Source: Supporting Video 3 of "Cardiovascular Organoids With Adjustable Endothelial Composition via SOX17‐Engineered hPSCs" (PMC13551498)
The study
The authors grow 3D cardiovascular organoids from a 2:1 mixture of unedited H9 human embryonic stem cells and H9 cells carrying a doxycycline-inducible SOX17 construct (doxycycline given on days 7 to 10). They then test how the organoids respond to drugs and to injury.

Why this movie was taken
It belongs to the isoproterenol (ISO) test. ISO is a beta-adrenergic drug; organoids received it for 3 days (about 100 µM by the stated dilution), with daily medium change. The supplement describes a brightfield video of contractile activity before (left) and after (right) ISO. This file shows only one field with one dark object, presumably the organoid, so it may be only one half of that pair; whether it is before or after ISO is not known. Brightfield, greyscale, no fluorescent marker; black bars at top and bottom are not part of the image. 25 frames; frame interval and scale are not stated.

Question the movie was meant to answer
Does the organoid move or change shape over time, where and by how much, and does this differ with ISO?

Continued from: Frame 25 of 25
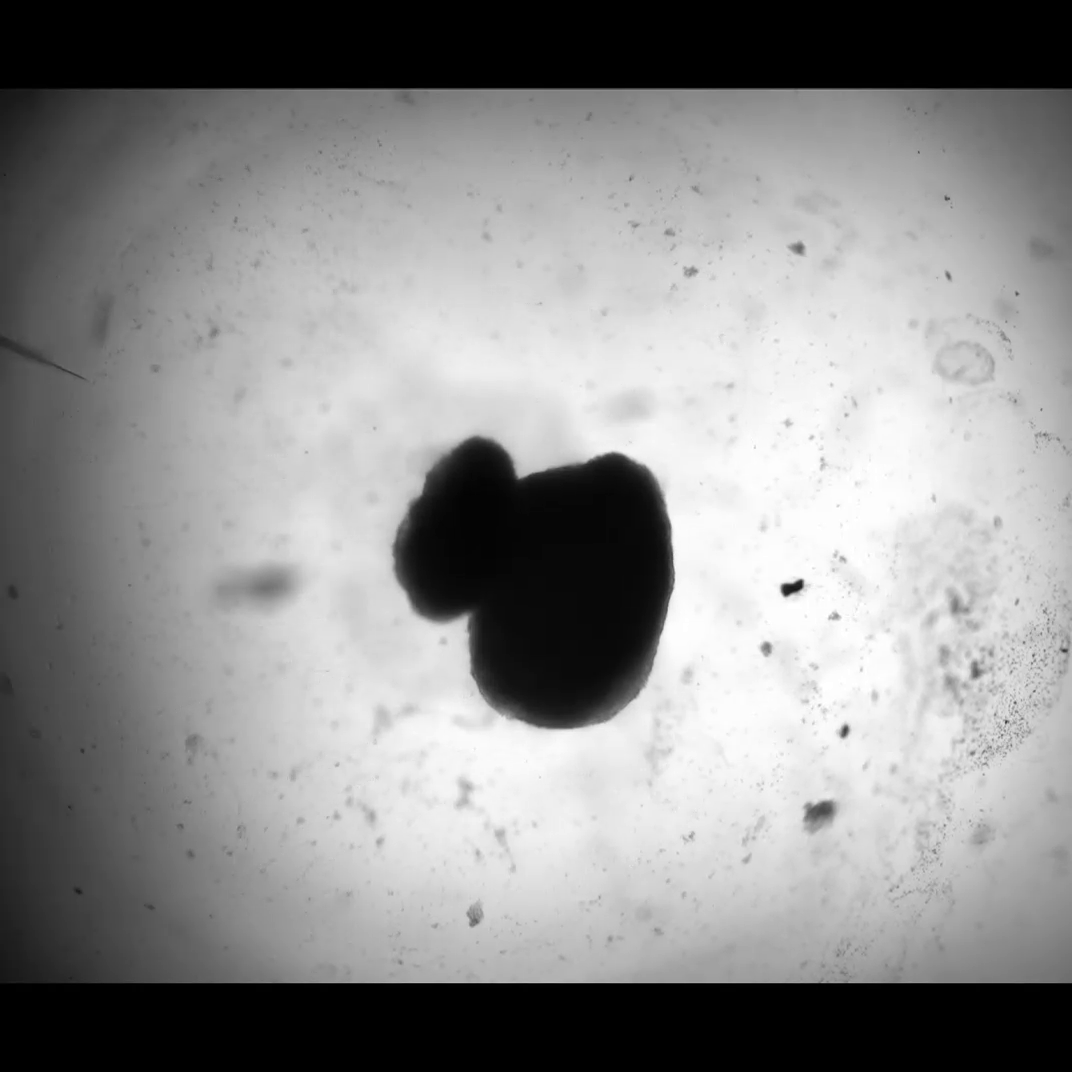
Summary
The organoid probably beats, weakly but repeatedly. In such tissue, pacemaker-like cardiomyocytes fire spontaneously, gap junctions spread excitation, calcium release shortens the sarcomeres, and calcium clearance lets the tissue spring back. Here only the outline is readable, because the mass is opaque; these cellular steps are inferred.

Through frames 1–5 the tissue held still. Its upper part then swung away from the smaller lobe's outer side at frames 7, 12, 18 and 24, with the lobe's lower edge lifting and the large body's far flank pushing outward. It was nearly back by frames 8, 14 and 20; about a third of the last swing remained at frame 25. One frame before each swing, the large body's upper margin sank slightly near its shoulder, and before the first three the smaller lobe tilted briefly the other way. The lower pole stayed anchored. Loose specks near the lobe crept steadily one way through swings and recoils, so flow does not explain the reversals.

Swings five to six frames apart suggest a pacemaker. Each is very small but several times larger than the jitter at rest, and the pattern repeats closely. The outline at frame 25 nearly matches frame 1, so no lasting remodelling is visible.

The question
This movie answers the question partly. The organoid moves: its upper tissue swings and recoils four times (frames 6–8, 11–14, 17–20 and 23–25), while the lower pole stays in place. The largest displacement, at the smaller lobe's tip and inner flank, is about half a percent of the organoid's width; it cannot be given in micrometres without a scale. Shape barely changes, since most of the motion is a turn of about half a degree around a point low in the large body.

The movie does not answer the ISO comparison. Its condition is unknown, and without a frame interval the spacing gives no beat rate, fast or slow. The paper's other brightfield recording, also 25 frames of a two-lobed organoid, may be its partner: it shows a single contraction that stays displaced for several frames. In other human cardiomyocyte tissue, acute ISO raised the spontaneous rate about threefold (PMC11666346). If both files share one frame interval, this movie would be the faster-beating condition, but neither the pairing nor the interval is stated.

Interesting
First, the large body's upper margin sinks before the main swing, and in the fourth beat it does so while the lobe's tip is still. Contraction may start in the upper large body, or only the first visible strain may appear there. Confidence in the order is moderate, in its cause low. Calcium imaging by light-sheet, then troponin T staining of sections, would locate the muscle; gently freeing the organoid would test whether adhesion holds the base.

Second, the lobes swing together, although the smaller lobe first tilts the other way in three of four beats. They could be electrically coupled with a short delay, or one could passively drag the other. Confidence in the shared swing is high, but in its cause low. Calcium or voltage imaging of each lobe, connexin 43 staining, and separating them at the cleft would distinguish these.

Third, rest lasts longer than displacement, and the rise is faster than the return. This could reflect a true twitch and pause, or faster beats aliased by sparse sampling. Confidence is low to moderate. High-frame-rate recording would settle the timing; ivabradine, which slows ISO-driven beating in human cardiomyocyte sheets (PMC11666346), would then test whether HCN pacemaker current contributes.

